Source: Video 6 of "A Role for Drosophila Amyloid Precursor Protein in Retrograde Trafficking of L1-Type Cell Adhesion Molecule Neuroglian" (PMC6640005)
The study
The authors use the giant fiber (GF) neurons of adult Drosophila, whose axons are 6–8 µm wide, to ask whether APPL, the fly homolog of Amyloid Precursor Protein, has a role in axonal transport. They live-image tagged proteins in GF axons of isolated central nervous systems, in the cervical connective, by confocal microscopy.

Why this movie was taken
It belongs to a pair comparing wild-type controls with APPL null mutants (animals a few days old). From the order in which the videos are cited, this is probably the wild-type control, but no genotype is printed in the frames. The grey signal is LAMP1-GFP, a marker of endo-lysosomal vesicles, expressed in the GFs with R68A06-Gal4. The axons were not photobleached beforehand. One view, with GF axons running horizontally; labels mark the soma side (left) and the synapse side (right). The legend gives acquisition at two frames per second; no clock or scale bar is printed.

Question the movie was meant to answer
How do LAMP1-GFP vesicles behave along the axon, and do they move, and if so in which direction?

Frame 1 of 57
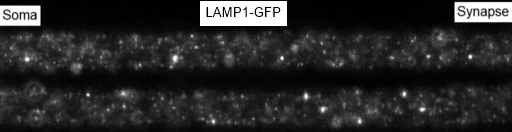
The two giant fiber axons run side by side through the cervical connective, carrying the escape command from the brain to motor circuits in the thorax. With the synapses so far from the soma, each axon depends on microtubule motors. In fly axons generally, microtubules point plus-ends toward the synapse, so kinesins carry cargo outward and dynein brings it back. Endosomes and autophagosomes formed distally usually mature and acidify as dynein hauls them somaward, while kinesins deliver fresh lysosomal membrane and hydrolases. LAMP1-GFP sits in the membrane of this endo-lysosomal family, so it marks a mixed population, not only degradative lysosomes.

Both axons are already stocked along their whole visible length and across their width: many small, dim puncta, a few much brighter compact ones that probably carry more LAMP1 or are clustered organelles, and some larger bodies near the axon edges. One of these, at the soma end of the lower axon, has a rim around internal material, as expected of a large late endosome or autolysosome, though its identity is a guess. No local pile-up suggests a blockage. A single frame cannot separate moving from parked vesicles; the film tests which travel, and which way, probably with APPL intact.

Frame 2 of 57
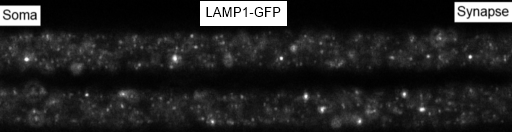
Over this half second the brightest LAMP1-GFP organelles hardly travel. Most keep their positions, and a few, including the bright one near the soma end of the upper axon and a small one at the inner edge of the lower axon, shift slightly somaward. The large rimmed body beside them stays put, which argues against a uniform drift of the whole preparation, but steps this small need later frames before they count as dynein-driven runs. Taking the axon's 6–8 µm width as a ruler, a vesicle on a sustained run at about 1 µm/s should advance roughly half a micrometre, clearly more than these did. They are therefore slow, paused or tethered at this moment.

The smaller puncta already show a direction. As a population they shift somaward by about 0.1 µm, while the parked bright vesicles among them do not move. One small vesicle near the soma end of the lower axon steps nearly 0.4 µm the same way. Diffusion or slipping out of the thin optical section would not favour one direction, so some of these puncta are probably already on dynein, although one step cannot say which.

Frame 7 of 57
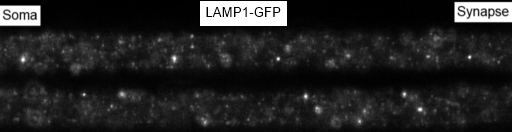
LAMP1-GFP organelles now sort into movers and parked ones, and nearly all movers go toward the soma. In the lower axon, a bright vesicle along the outer edge covers roughly 1.5 µm in 2.5 s (0.5–0.6 µm/s, with axon width as the ruler), and several other bright ones in both axons creep the same way at 0.1–0.5 µm/s. A small vesicle in the middle of the lower axon, nearer the soma, goes faster, about 2 µm at 0.8 µm/s. Bright neighbours in the same axons, and the rimmed body, barely move, so tissue drift cannot explain this.

Sustained somaward motion fits dynein hauling endo-lysosomes toward microtubule minus-ends. The slower pace of bright cargo could reflect drag, unresolved pauses or opposition from bound kinesins; parked organelles may be tethered or have inactive motors.

Outward traffic exists too, but it is rare and dim. Near the soma end of the upper axon, a faint vesicle runs almost 2 µm toward the synapse at about 0.75 µm/s, step after step, which fits a kinesin. No bright organelle does this.

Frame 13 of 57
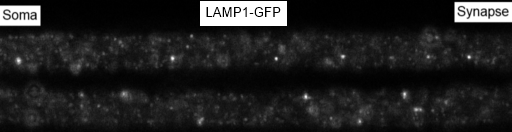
Somaward transport now clearly includes rimmed endo-lysosomal bodies. Near the synaptic end of the upper axon, one at the axon edge moves steadily somaward by about 1 µm in 3 s (0.3–0.4 µm/s), while a small vesicle not far away stays put. Compact organelles in the same axon travel at similar speed, so size-dependent drag, suggested earlier, probably does not set the pace alone. Dynein number, activation or opposing kinesins are plausible alternatives.

Individual speeds also change. The vesicle at the lower axon's outer edge slows and nearly stalls after its faster run, as expected if motors disengage or meet an obstacle. Farther toward the synapse in that axon, one bright spot resolves into two: the leading one moves somaward and the other stays where the spot was. That could be overlapping vesicles separating or one organelle dividing; these frames cannot decide.

A small, dim vesicle next to a parked bright one at the inner edge of the lower axon runs about 3 µm toward the synapse at 1 µm/s, with no pause. Kinesin-driven export therefore runs alongside the somaward stream, faster than the bright cargo but far rarer.

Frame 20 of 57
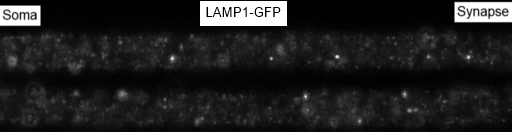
Somaward transport continues, and a parked cargo starts to run. In the lower axon, between the soma end and mid-axon, a small vesicle that had barely moved sets off around 7–8 s and then travels steadily at about 0.7 µm/s, as expected if dynein is recruited or activated, or a tether lets go. In the upper axon, the bright organelle at the soma end and two compact mid-axon vesicles each advance about 1 µm in 3.5 s, near 0.3 µm/s, while the rimmed body near the synaptic end slows to under 0.2 µm/s. Others in both axons hold position between these movers, so dynein engaged on individual cargoes fits better than bulk flow. In the lower-axon pair the leading spot pulls ahead first and its partner follows late, so the two are separable.

The soma-end organelle in the upper axon changes from a compact spot to a dimmer ring as it travels. Leaving the focal plane is the likeliest cause. This weakens my earlier reading of rimmed bodies as large late endosomes or autolysosomes: some may be smaller, defocused vesicles, so the size-versus-speed comparison is unsafe.

A dim vesicle in the upper axon runs about 2 µm synapseward; bright ones do not.

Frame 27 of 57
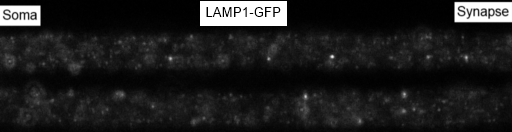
Dynein-directed movement continues at widely different speeds. The small lower-axon vesicle that recently started from rest now covers about 2.4 µm in 3.5 s (0.65 µm/s), while bright cargo spreads from roughly 0.1 to 0.3 µm/s. In the upper axon, the brightest mid-axon vesicle moves at nearly 0.3 µm/s, while the compact vesicle ahead of it slows to about half that. A larger, diffuse body behind that slower one moves faster and draws alongside. Apparent size therefore does not set speed, although defocus may exaggerate that body's size.

In the lower axon, a round body with an inner spot slides nearly 1 µm somaward beside a bright vesicle that does not move. This contrast, only micrometres apart, argues strongly against flow or drift and suggests control at each cargo: engaged dynein on one, probably tethering or inactive motors on the other. Farther toward the synapse, the leading member of the pair pulls about 1 µm ahead as its partner slows to a stop.

Along the upper axon's outer edge, a dim vesicle runs almost 3 µm toward the synapse at about 0.9 µm/s, so outward runs remain scarce but quick.

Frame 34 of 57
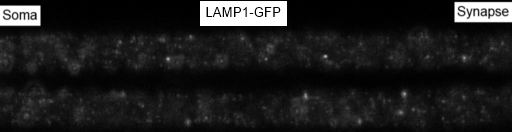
Somaward transport stays selective, and individual vesicles run faithfully. The brightest mid-axon vesicle in the upper axon advances in small, regular steps, about 1.3 µm in 3.5 s (nearly 0.4 µm/s) without reversing, as expected while dynein stays engaged. The compact vesicle ahead of it still creeps at 0.1–0.2 µm/s. In the lower axon, a vesicle along the outer edge covers about 1 µm and another farther toward the synapse about 0.6 µm. The latter slides away from a bright neighbour that remains parked, again pointing to control at each cargo.

The soma-end organelle of the upper axon keeps moving nearly 1 µm somaward, while its central spot fades and its concentric rim broadens. That pattern strengthens defocus as the explanation, so its inner spot should not be read as lysosomal content.

The small puncta follow the same rule as the bright cargo: about half of those that can be followed move somaward, typically at 0.4 µm/s, and most of the rest are still. About one in twenty moves the other way. The clearest, toward the synaptic end of the lower axon, covers nearly 4 µm at about 1.1 µm/s, a pace that fits a kinesin.

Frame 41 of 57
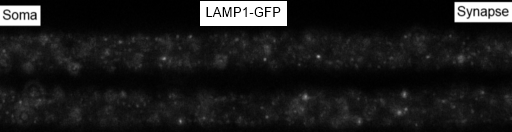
Dynein-driven traffic persists, and vesicles start and stop independently. Near the soma end of the lower axon, a small vesicle runs somaward almost 2 µm in 3.5 s (about 0.5 µm/s) without visible reversal, while one behind it on almost the same line, which had been travelling at a similar speed, slows to a near halt after about 0.5 µm. The round body beside the inner edge slides nearly 1 µm toward the large rimmed body, which remains parked.

Farther toward the synapse in that axon, the parked trailing member of the pair sets off around 18 s and runs about 1.5 µm in 2.5 s (0.5–0.6 µm/s) toward its partner, which has itself stopped. In the upper axon, the compact vesicle nearer the soma, which had been creeping at about 0.1 µm/s, now doubles to just over 0.2 µm/s. Recruitment of more active dynein or release from a tether could explain both. The brightest mid-axon vesicle and the lower axon's outer-edge vesicle hold about 0.4 µm/s.

A dim vesicle in the upper axon runs nearly 3 µm synapseward at about 0.8 µm/s; no bright organelle does.

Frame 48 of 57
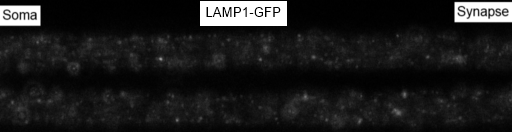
One vesicle overtakes another here, so two crowded cargoes keep separate transport. In the lower axon toward the synapse, the trailing member of the pair reaches its now parked partner, the two overlap as one brighter, elongated spot at about 21–23 s, and the trailing one then emerges on the soma side while the partner stays nearly still. They passed side by side or one over the other; fusion is not needed.

In the upper axon, the brightest mid-axon vesicle dims and drops from about 0.4 to below 0.2 µm/s after about 21 s, as if its dynein partly disengages. The compact vesicle ahead of it does the opposite, speeding up to nearly 0.3 µm/s, and the one nearest the soma holds 0.2 µm/s, so the slowing is not shared. Near the soma end of the lower axon, a small vesicle keeps about 0.45 µm/s while the vesicle behind it on almost the same line stays put. A diffuse body at the upper axon's soma end moves about 1 µm, yet a ringed body behind it barely moves. The lower axon's outer-edge vesicle slows to about 0.2 µm/s.

In the last second a vesicle leaves a blurred spot in the lower axon and moves over 1 µm toward the synapse.

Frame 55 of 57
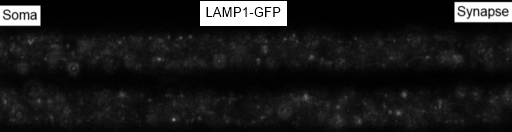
Dynein-driven runs continue beside stationary cargo, and the clearest outward run of the film crosses the same axon. In the lower axon, toward the synapse, a sharp small vesicle covers nearly 5 µm synapseward in 3.5 s, about 1.4 µm/s, at every step and without pause. No bright mover here matches that speed in the somaward direction, so a kinesin is the likely motor. A second vesicle farther along runs the same way at about 1 µm/s.

Somaward, a bright vesicle near the soma end of the lower axon travels by nearly 1.5 µm (about 0.4 µm/s), while the vesicle behind it on almost the same line does not move. Mid-axon, a rimmed body slides about 1 µm near a parked bright vesicle, and the vesicle that overtook its partner draws about 1 µm farther from it. Compact bright vesicles in the upper axon creep at only about 0.1 µm/s and the diffuse body at its soma end nearly stops, probably because motors disengage or tethers take hold.

Along the upper axon's outer edge near the soma, two small vesicles run somaward; the trailing one catches up, which requires no fusion. Nearby, a spot creeps synapseward about 1 µm, slowly but steadily.

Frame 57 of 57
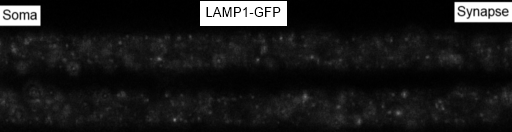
Both directions of transport are still running in this last second. The sharp vesicle in the lower axon advances another 1.4 µm toward the synapse, faster than any bright somaward cargo, which fits kinesin-driven export. Near the soma end of the upper axon, a spot shifts another 0.4 µm synapseward, continuing a slow drift of several seconds in the same direction; a neighbour coming into focus would not produce that.

Somaward runs remain the rule. In the upper axon, a faint vesicle near the soma and another along the outer edge mid-axon each advance about 0.5–0.7 µm, while the bright mid-axon vesicle stays parked. In the lower axon, the vesicle nearest the soma covers about 0.4 µm, while the two behind it creep under 0.2 µm. The outer-edge vesicle barely moves, as expected if its motors are paused or opposed.

Overall, bright LAMP1-GFP organelles in this movie are either parked or moving somaward, with speeds that change cargo by cargo. Small vesicles also go mostly somaward, with a minority running synapseward, often faster. Whether this depends on APPL requires the paired null-mutant movie.

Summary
The giant fiber axons carry endo-lysosomal organelles along microtubules whose plus-ends, in fly axons generally, point toward the synapse (PMC9550224). Somaward travel therefore implies dynein and outward travel kinesin, although no motor was imaged. Both axons began full of LAMP1-GFP vesicles, with no local pile-up suggesting a blockage. By 3 s the bright organelles had split into parked and somaward-moving groups. The brightest mid-axon vesicle of the upper axon ran at 0.3–0.4 µm/s until about 21 s, then slowed to about 0.1 µm/s. A compact neighbour ahead of it covered nearly 5 µm with changing pace. Small vesicles moved mostly somaward too, typically at 0.4–0.5 µm/s and up to nearly 1 µm/s. A minority ran synapseward throughout, the clearest covering over 7 µm at about 1.4 µm/s in the last 6 s. Two bright vesicles at the inner edge of the lower axon, and a rimmed body near its soma end, held position throughout, which rules out bulk drift. Speeds use axon width as a ruler and are approximate. The signal fell by about half, probably by bleaching.

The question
The movie answers it well. LAMP1-GFP vesicles either stay parked or move, and movement is mainly toward the soma. Among vesicles followed for several seconds, about half moved somaward, most others stayed put, and roughly one in twenty moved synapseward. Bright organelles moved only somaward, at about 0.1–0.6 µm/s with pauses and speed changes; outward runs were small vesicles, mostly at 0.4–1.1 µm/s. Comparing frames 13, 27 and 41 shows the somaward case best: the brightest upper-axon vesicle advances steadily while the two bright vesicles along the inner edge of the lower axon stay fixed. Frames 48 and 55 show an outward vesicle between those two. Without prior bleaching, crowding may still hide some fast outward runs, so their share is a minimum. Whether APPL matters needs the partner film, whose label marks it as the APPL mutant, and counts from several animals.

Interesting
1. Some bright organelles stay fixed for 28 s while others pass within micrometres, and in the lower axon one vesicle overtakes its parked partner at about 21–24 s. Parked cargo can also start: a small lower-axon vesicle sat still until about 7 s, then ran at 0.6–0.7 µm/s. The behaviour is certain; tethering or inactive dynein is a guess. Longer imaging with labelled dynein, microtubules and mitochondria could show whether stops occur at fixed sites.

2. Outward runs are rare but fast. They may be kinesin delivering fresh lysosomal membrane to the synapse; in fly motor neurons, LAMP1 needs the lysosomal GTPase Arl8 to accumulate there (PMC6176938). The runs are certain, their cargo and motor are not. Bleaching a stretch first, and imaging Arl8 or kinesin mutants, would test this.

3. Pace changes belong to single cargoes. One bright vesicle slows at 21 s as its neighbour speeds up, while the typical somaward speed stays near 0.4 µm/s from start to end, so the film gives no sign of light damage or energy loss.

4. Rimmed bodies also move somaward. One bright spot turned into a ring as it travelled, so many rings may be defocused vesicles. Z-stacks with Atg8, Rab7 and acidity markers would show which are real autolysosomes.

